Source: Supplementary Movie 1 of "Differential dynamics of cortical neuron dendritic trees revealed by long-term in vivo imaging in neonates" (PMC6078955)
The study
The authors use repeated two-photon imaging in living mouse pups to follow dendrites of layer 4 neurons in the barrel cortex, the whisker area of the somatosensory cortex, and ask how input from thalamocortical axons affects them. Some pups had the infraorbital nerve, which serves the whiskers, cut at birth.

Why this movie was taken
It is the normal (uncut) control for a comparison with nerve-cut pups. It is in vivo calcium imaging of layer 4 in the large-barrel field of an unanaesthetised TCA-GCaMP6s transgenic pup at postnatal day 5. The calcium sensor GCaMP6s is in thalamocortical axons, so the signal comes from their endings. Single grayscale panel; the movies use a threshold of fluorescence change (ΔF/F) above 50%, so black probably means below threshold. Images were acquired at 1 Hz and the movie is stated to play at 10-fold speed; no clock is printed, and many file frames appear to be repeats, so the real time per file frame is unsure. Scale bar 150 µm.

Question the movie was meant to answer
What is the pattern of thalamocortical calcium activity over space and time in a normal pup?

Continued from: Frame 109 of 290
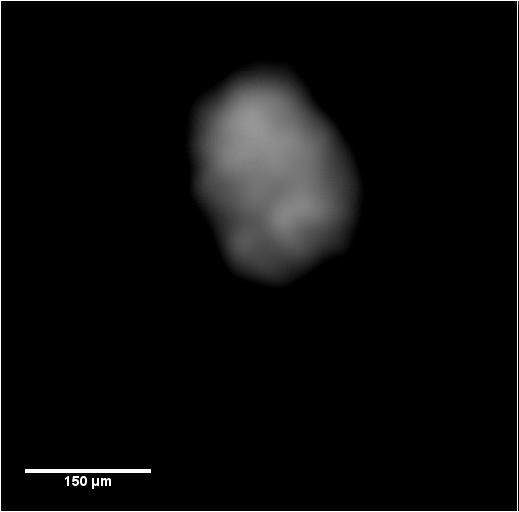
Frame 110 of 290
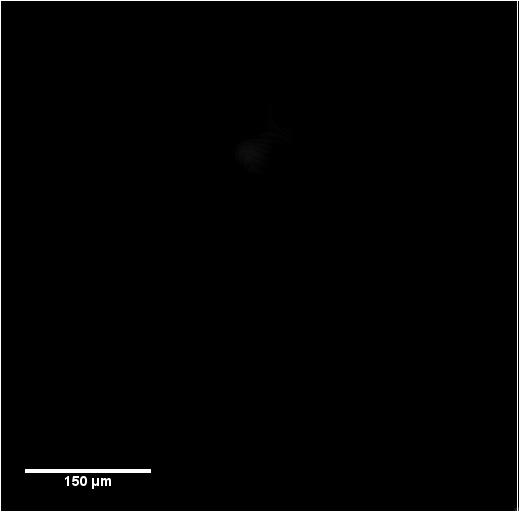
The broad volley has ended almost completely within one file frame, so frame 109 did not catch the start of a prolonged rise. GCaMP6s, above threshold over about 265 by 200 µm, now barely passes the cut-off in a remnant roughly 55 µm across. The thalamocortical endings have probably stopped or greatly slowed firing and are clearing calcium. As before, the display seems to start near the cut-off, so the fall looks deeper than it was and need not mean that more than one second passed.

The remnant lies in the end that responded more strongly, while the weaker peak is gone, as expected if strong responders cross the threshold last. It sits some 35 µm from the former maximum, among endings that had been almost as strong, so no later firing is needed to explain it. It also partly overlaps the patch that was active alone at frame 70, so these endings may be more responsive, more densely packed or slower to clear calcium. The near-joint collapse of both peaks fits shared upstream drive but cannot separate one barrel from two. No other endings have crossed threshold, again giving no sign of an onward wave.

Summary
Thalamocortical axons carry whisker-pathway activity into layer 4, and spikes reaching their endings let in calcium that brightens GCaMP6s. In this uncut P5 pup the endings mostly stayed below threshold, then fired in local volleys within a fixed set of patches. The same sites returned repeatedly: the edge territory of frame 27 at 55, 77 and 82, the second territory of 28 at 77 and 94, and the long territory at 29–30, 77, 94–96 and 103–104. Some volleys involved one patch, others several (77, 93–95), and one patch was recruited weakly at 70, patchily at 95 and almost fully at 109. Most faded within one or two file frames, probably because firing stopped and the endings cleared calcium. My notes end at frame 110, about 90 s after the title card if each file frame is one 1 Hz sample. No active frame is a repeat, which fits that, but no clock confirms it. The rest of the file continues the pattern, with larger rounds: at 268–270, six territories crossed threshold within three frames.

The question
The movie answers it well for space and only partly for time. In space, the endings fire as a mosaic of at least seven fixed patches; those wholly in view are about 200–300 µm long and 150–200 µm wide at full recruitment. Their borders recur from burst to burst, as expected of barrels, although no barrel map is shown. In time, brief volleys alternate with silence. Counting these seven patches, about 27% of all 270 imaging frames have at least one clearly active, and roughly 60% of those have only one. No wave crossed layer 4; at 93–95 a patch lying between two active ones was recruited after both, though 1 Hz sampling could miss a fast wave. The cut-pup movie looks different: activity is not abolished, but it covered more than half the field in 22 of 300 sampled frames, while here it never exceeded about 37%. That is one pup each, and display scaling may differ. In other work, neonatal thalamocortical endings and layer 4 neurons show this barrel-wise "patchwork" activity. Local anaesthesia of the whisker pad blocks it in cortex but cutting the infraorbital nerve does not, which points to the trigeminal ganglion, and only about 11% of layer 4 firing episodes accompany movement of the matching whisker (PMC11140076, PMC9522796). This movie cannot identify the source. The 50% threshold also hides weak activity.

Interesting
1. Patches change partners. The long territory fired with others at 77 and 94 but alone at 103, and over the whole file some adjoining territories are active together more often than others. Upstream coupling may therefore vary from burst to burst and be stronger for neighbouring whiskers. Confidence is moderate. Test with pairwise correlations over long recordings, with whisker video and muscle recordings.

2. The last endings to fade recur. The second territory's remnant lay at nearly the same place at 29, 78 and 95, although the 94 peak was elsewhere. That suggests a lasting local property, such as denser endings or slower calcium clearance, more than chance timing. The long territory's ends also differed at 29–30, 95 and 104, within what looks like one barrel. Confidence is low to moderate. Test with faster imaging of raw signals and a barrel map made afterwards.

3. Some dim spots are fixed. One in the long territory stays within about 12 µm at 77, 94, 95 and 103, and the notch at the field edge recurs at 27 and 55. They could be vessels, gaps between axon clusters or endings that are rarely recruited. Confidence is moderate that they are structural. Test by labelling vessels and axons, then comparing unthresholded signals at the same places.

